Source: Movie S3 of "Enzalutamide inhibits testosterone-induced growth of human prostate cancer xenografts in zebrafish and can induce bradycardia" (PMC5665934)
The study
The authors graft human prostate cancer cells into zebrafish embryos, add testosterone and the anti-androgen enzalutamide to the water, and separately test what enzalutamide and the potassium-channel blocker terfenadine do to embryo survival and heartbeat.

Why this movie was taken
It is the terfenadine example in a set of three (vehicle, 13 µM enzalutamide, 15 µM terfenadine). It shows one Tg(myl7::eGFP)/casper embryo, without grafted cells, after 24 h in 15 µM terfenadine. Casper fish are transparent; the green eGFP signal shows the heart. The legend says 72 h post-fertilization; whether that is the age at filming or at the start of treatment is unclear. Single panel, inverted compound microscope; opens with a title card. Images were taken every 200 ms; the movie is stated to play at 25 frames/s, about 0.3 times actual speed, so many frames are repeats. No clock or scale bar is stated; whether the embryo was anaesthetised for filming is not stated.

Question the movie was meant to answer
How does the heart beat, in rate and rhythm, after 24 h in terfenadine?

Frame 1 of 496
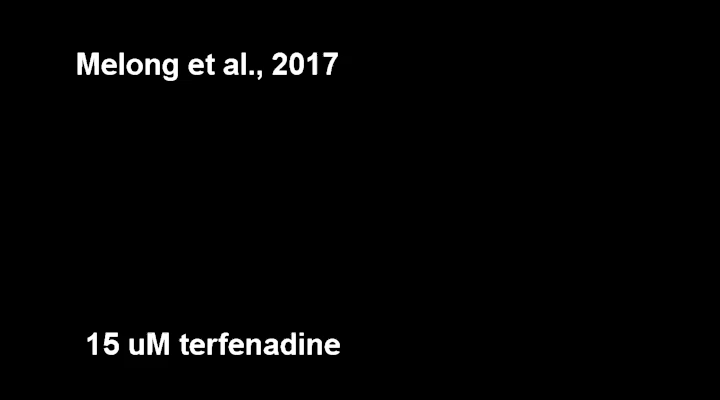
The system is the two-chambered heart of a zebrafish embryo a few days old, exposed to 15 µM terfenadine for 24 h. The myl7 promoter drives eGFP in the cardiomyocytes of both chambers, so the reporter shows where the muscle wall is and how it moves, but not voltage or calcium. Normally, pacemaker cells at the venous inflow fire, the impulse crosses the atrium, slows in the atrioventricular canal, then activates the ventricle, giving one ventricular beat per atrial beat, at roughly 2–3 per second at this age.

Each ventricular cell must repolarise before it can fire again, largely through the ERG potassium current (the channel encoded by kcnh6a in zebrafish). Terfenadine blocks ERG. In other zebrafish work, such block lengthens the action potential until the ventricle is still refractory when the next impulse arrives, so it answers every second atrial beat (2:1 block). At micromolar doses terfenadine can also inhibit sodium and calcium channels, which could slow or weaken beating.

The movie tests rate and rhythm; with images every 200 ms, beating near or above 2.5 per second would be misread. This frame is only the title card naming the drug, so the heart's state is not yet known.

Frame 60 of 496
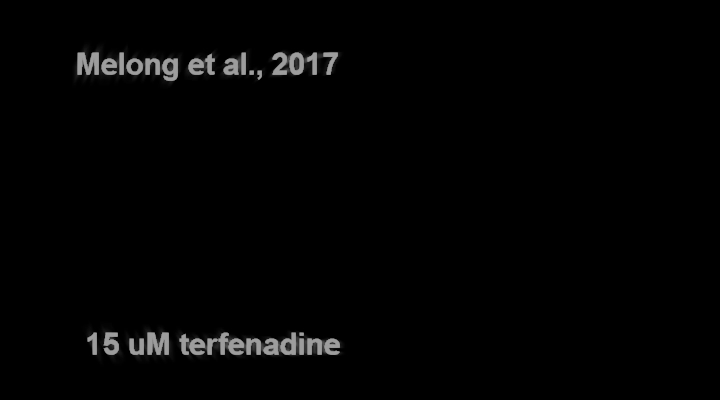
The heart has not yet come into view: the title card is only fading, so this interval says nothing about the rate or rhythm of either chamber, and the missing eGFP signal must not be read as a silent or absent heart.

Once the myocardium appears, the comparison that matters is between the chambers. If terfenadine is mainly blocking ERG, the atrium should keep its regular pace while the ventricle contracts on only some atrial beats. If pacemaker cells or calcium entry are also suppressed, both chambers should slow together or contract weakly. With no recording of this embryo before treatment, any slowing can be judged only against the separate vehicle movie.

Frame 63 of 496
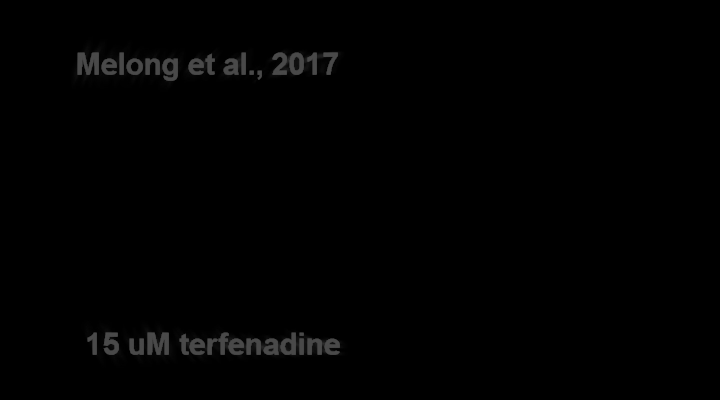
The heart is still hidden: only the title card dims across these frames and no myl7-driven eGFP signal has appeared, so neither chamber's rate nor rhythm can be judged, and the choice between 2:1 block and general slowing stays open.

Even with the heart in view, an interval this short would show little. At the stated 0.3 times actual speed, three movie frames cover only about 0.04 s of the embryo's time, a small part of one normal beat. The time scale itself needs care: images 200 ms apart shown at that speed should each be held for about 17 frames, and a shorter hold would mean that the two stated figures cannot both apply. The safest measure of rhythm will be the number of distinct images from one contraction of a chamber to its next, which can be compared with the vehicle heart without choosing a clock.

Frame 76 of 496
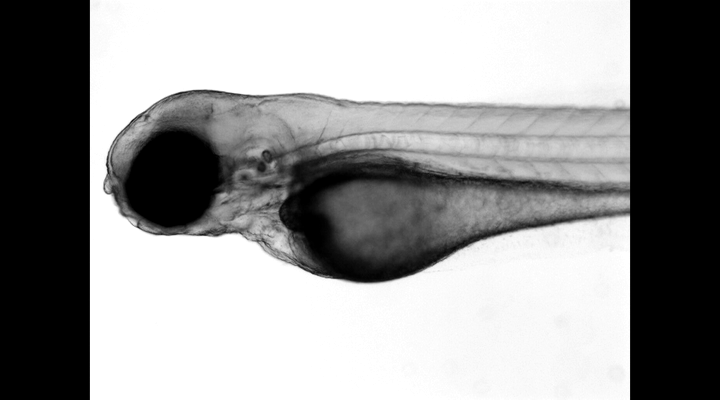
The treated embryo has come into view, and its body is intact after 24 h in terfenadine: the trunk is straight, with regular muscle segments and a continuous notochord, and the ear contains two otoliths. The drug has therefore not grossly disrupted the body plan. Casper fish lack most skin pigment but keep it in the retina, so the eye is opaque while the tissue around the heart transmits light.

The heart lies ventrally, in the pericardial cavity between the head and the front of the yolk. That region is not ballooned. Failing circulation in zebrafish embryos often leads to fluid build-up there, so severe oedema is absent, although mild swelling or a slowed beat remains possible. The chambers are hard to separate, and one still image cannot show rate or rhythm.

Earlier notes expected eGFP, but this is a transmitted-light view, so wall motion must be judged from tissue contrast unless fluorescence appears later.

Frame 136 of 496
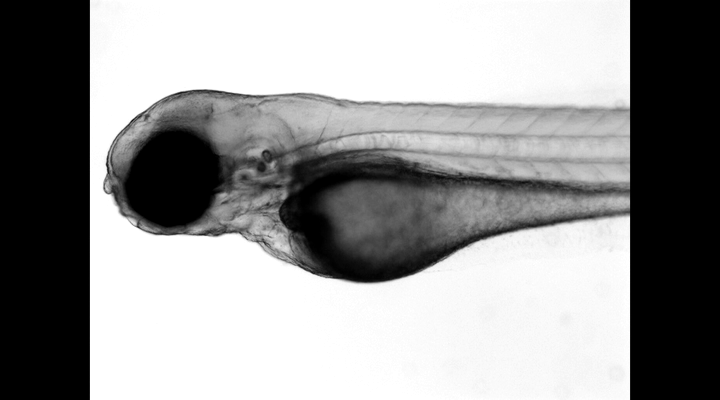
The heart is beating. It enters this interval with the ventricle already drawn in and relaxing, then completes two more cycles. In each, the dorsal wall of the ventricle bulges while the tissue along the pericardial floor, where the atrium's lower part lies, is pulled inward; in the next image the ventricle has drawn in (floor pulled in near frames 96 and 121, ventricle contracted near 101 and 126). Probably the atrium is emptying into the ventricle, which then ejects. The trunk and ear show no such movement, so this is not drift of the whole embryo.

The ventricle relaxes within one or two images and rests for about two more. One cycle takes five images, or 25 movie frames, and no extra wall movement appears between beats, so this stretch gives no sign of 2:1 block.

Each image lasts five frames, so the stated 200 ms spacing and 0.3 times speed cannot both hold. The first gives about 60 beats per minute and the second about 200. The second is close to the 197 per minute measured in untreated zebrafish at 28 °C (PMC7005164), so slowing is not shown here.

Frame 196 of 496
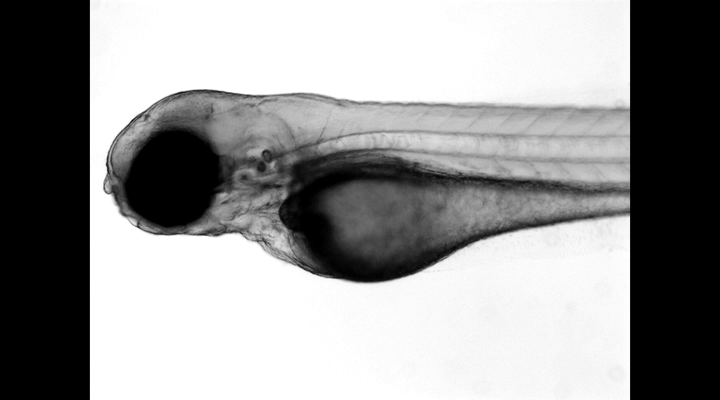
The heart keeps a regular beat, with contractions near frames 146–151 and 171–176 and a third under way at 196, each 25 frames or five images after the last. In the first, the pericardial floor is drawn inward and the ventricle bulges before it contracts. In the second and third, the ventricle is already contracting in the first image that shows movement, so the moment of greatest filling probably fell between images; those beats need not be weaker.

Even spacing argues against irregular rhythm, although with five images per cycle the timing is known only to within about one image. Between contractions both the ventricle and the tissue beneath it stay at rest, with no extra movement that would suggest an atrial impulse blocked before the ventricle. The faint atrium lies partly against the opaque yolk, so a weak atrial beat could be missed.

The drug-treated pacemaker therefore seems to fire steadily, and every visible cycle reaches the ventricle. The brain and trunk muscle remain translucent, so there is no sign of widespread tissue death.

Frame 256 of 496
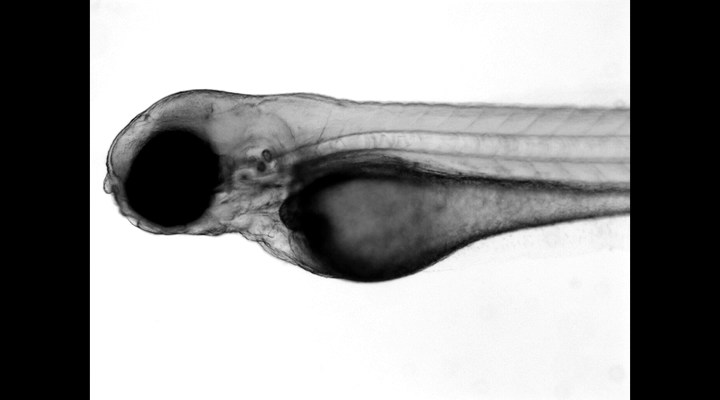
The heart holds the same rhythm. The contraction that began at frame 196 finishes, and further beats follow near 221–226 and 246–251, still five images apart. As sampling shifts slightly through the cycle, the inward pull of the pericardial floor and the bulge of the ventricle become plain again in the last of these beats, and the ventricle draws in one image later. The change in apparent strength is therefore probably sampling rather than alternation of strong and weak beats, which would alternate from beat to beat instead of drifting over several.

A ventricle answering every second atrial impulse should leave an atrial contraction midway between its own beats. None is visible, so steady one-to-one conduction is the better reading, within the limits of this view. Ventricular relaxation is again nearly complete within one or two images and a rest follows, so these cells recover well before the next impulse. ERG may still be partly blocked, but wall movement cannot measure action-potential length.

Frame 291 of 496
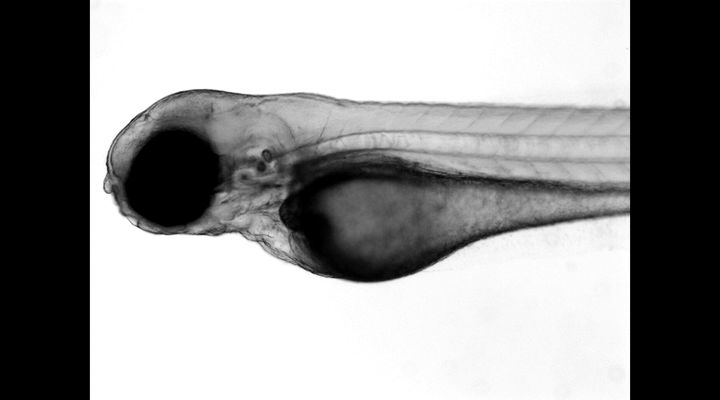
The heart contracts once more, with the pericardial floor pulled inward and the ventricle rounded out near frame 271, and the ventricle drawn in by 276; it then relaxes and is at rest by 291. This is again five images after the previous beat, completing a steady run through the transmitted-light clip. The vehicle heart takes about 5.3 images per beat in its own clip, so if the image spacing is the same this heart is not slower here.

Pumping nevertheless seems weak. In the vehicle embryo, moving blood cells make the trunk vessels flicker strongly between images. In this embryo the corresponding region shows almost no such flicker despite the beating heart. Few blood cells are probably moving there, because the heart ejects little or few cells reach those vessels; vessels lying out of focus remain possible.

The pericardial cavity is still narrow, so weak forward flow has not been accompanied by gross fluid build-up. The brain and trunk muscle have not turned opaque, in keeping with a living embryo.

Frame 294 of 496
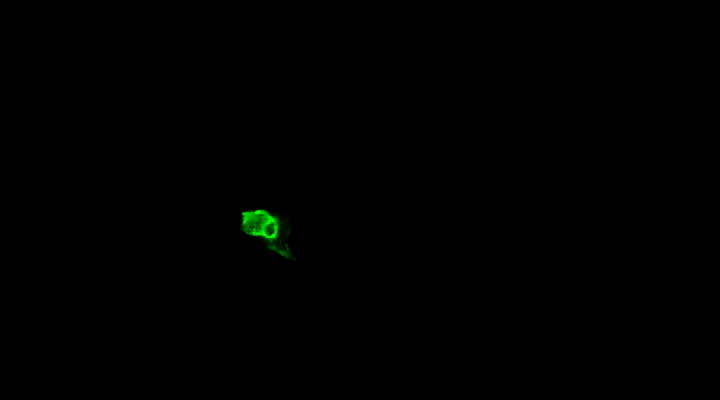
The heart's muscle wall is now visible directly: the recording has switched from transmitted light to myl7-driven eGFP, so the signal's sudden appearance is not gene activation. After 24 h in terfenadine, cardiomyocytes still hold the reporter and form a coherent wall, which argues against wholesale loss of heart muscle; the contractions seen just before show that it still works.

The brighter, compact part toward the head is the ventricle, whose wall is thicker. The atrium is much dimmer: a denser strip tapers along the pericardial floor to the inflow end, and a faint sac spreads behind it beside the yolk. Its true outline is therefore wider than the strip alone. The ring where the chambers meet may be the atrioventricular canal seen end-on, or simply an open lumen.

One image cannot show where in its cycle the heart is. This is probably a separate recording, so the transmitted-light rhythm should not be carried into it. The two chambers can now be followed separately, making 2:1 block easier to test.

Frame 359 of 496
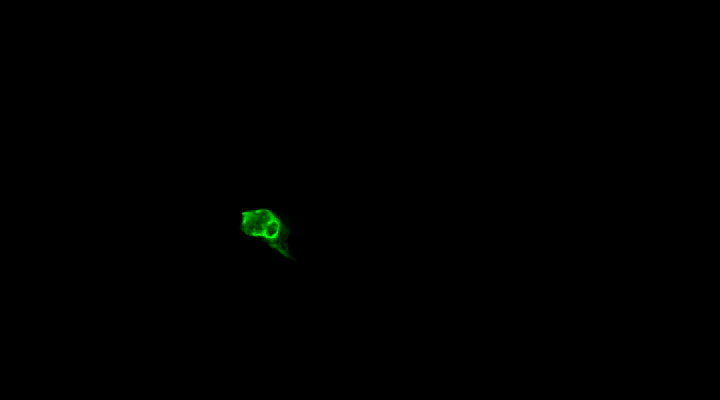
The heart completes one full beat and begins another. The ventricle first finishes relaxing from a contraction that preceded this clip. Near frame 319 the atrial strip tightens and the ventricle fills, its dorsal wall bulging and its wall dimming as the muscle stretches. In the next image, near 324, the ventricle contracts: its outline shrinks by about a tenth and its eGFP brightens as the muscle thickens and packs together. It relaxes gradually over about four images, rests for two or three, and at 359 the atrium tightens again while the ventricle bulges and the ring between them shifts away from the head. A small tilt of the heart could add to the shape change, but opposite changes in the two chambers argue against simple drift.

The two fillings are eight images apart, compared with about five per beat in the vehicle heart, so the cycle is longer if the image spacing is the same. No separate atrial contraction appears between them. One-to-one conduction with a longer cycle therefore fits better than 2:1 block, in which the atrium should have contracted twice.

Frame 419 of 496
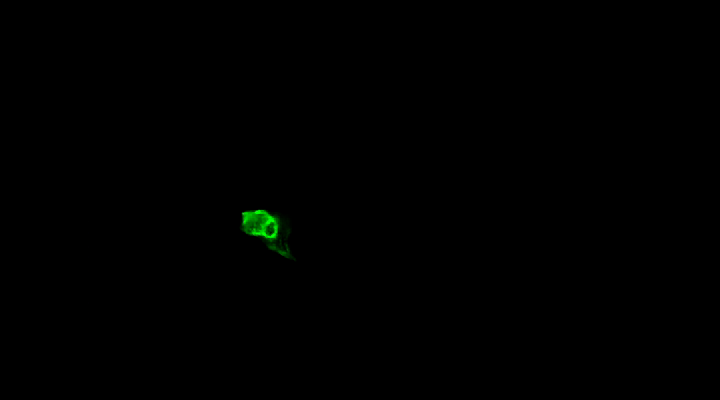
The heart completes the beat begun in the last interval and then makes a second one. By frame 364 the ventricle has contracted: its bulging roof has flattened, its wall has drawn in and looks brighter, and the ring has shifted toward the head while the atrial strip broadens as the atrium relaxes. The ventricle relaxes over four or five images and rests until about 399. At 404 the dim atrial sac brightens and the ventricular roof starts to rise; by 409 the atrial strip has tightened; at 414 the ventricle contracts. By 419 it is already relaxing, so the interval ends within a beat and not in a long pause.

Each ventricular contraction follows one atrial contraction, and no extra atrial movement appears in the rest between them, which favours one-to-one conduction over 2:1 block. The two contractions are ten images apart where the preceding pair were eight. Since each is timed only to about one image, this leaves mild irregularity possible but not shown. The ventricle relaxes and rests well before the atrium starts the next cycle, so it is not held contracted through a missed impulse. A slower pacemaker would explain a longer cycle in both chambers.

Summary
In the zebrafish heart, inflow pacemaker cells excite the atrium, which fills the ventricle; after a delay at the atrioventricular canal, the ventricle contracts. Ventricular cells need potassium currents, including ERG, to repolarise before the next beat. Terfenadine blocks ERG and, at micromolar doses, can also inhibit calcium and sodium channels.

After the title card, the embryo appears in transmitted light (frames 76–291). Its trunk is straight and the pericardium is not ballooned. The heart beats throughout: every 25 frames the pericardial floor is drawn in and the ventricle fills, then contracts (near frames 101, 126, 151, 176, 201, 226, 251 and 276; the clip opens during recovery from an earlier beat). Trunk vessels show almost none of the blood-cell flicker seen in the vehicle embryo. The view then switches to myl7-driven eGFP (frame 294), probably a separate recording. The ventricle contracts near frames 324, 364, 414 and 454, each time just after the atrium, and relaxes over about four images before a short rest. The clip ends at rest.

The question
The movie answers rhythm better than rate. In both clips each ventricular contraction follows filling, with no extra atrial beat between, so conduction looks one-to-one. Beats are evenly spaced in transmitted light and 8–10 images apart in fluorescence, regular within the sampling limit. The vehicle heart takes 5.1–5.3 images per beat. The treated heart takes 5.0 in transmitted light, but about 8.8 in fluorescence, so slowing by about 1.7-fold appears only in the second clip and assumes equal image spacing. Absolute rates are uncertain because every image lasts five frames: 200 ms spacing would mean real-time playback, while 0.3 times speed would mean 60 ms. On the 0.3 scale, the vehicle beats about 190–200 times per minute, near published untreated values (PMC7005164), and the treated heart about 200, then about 115. With 200 ms spacing these would be about 57–59, 60 and 34. One embryo per condition cannot establish a drug effect.

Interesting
First, the same movie gives two cycle lengths. Relaxation also takes more images in fluorescence, so either the heart slowed as a whole or the two clips had different image spacing. In the vehicle and enzalutamide movies the two views agree within about 15%, which makes real slowing plausible. Confidence is low to moderate. Continuous recording with a clock, at one image rate and temperature, would decide.

Second, 2:1 block is not evident here, although 10 µM terfenadine for 24 h caused it in 94% of larvae in another study (PMC8533351), with the ventricle held contracted during missed beats. This ventricle relaxes before each next atrial beat. Confidence is moderate for the fluorescence clip and lower in transmitted light. Drug uptake or individual differences may explain the contrast; voltage and calcium reporters, with a dose series, could test this.

Third, the heart beats yet little blood appears to move. The area of the bright heart wall falls by about 15% per beat against 26% in the vehicle, which suggests weaker pumping, but the hearts are oriented differently and filling peaks last only one image. Vessels out of focus are also possible. Confidence is low to moderate. Chamber volumes and red-cell tracking, then washout, would show whether output falls and recovers. Despite this, there is no gross pericardial swelling.

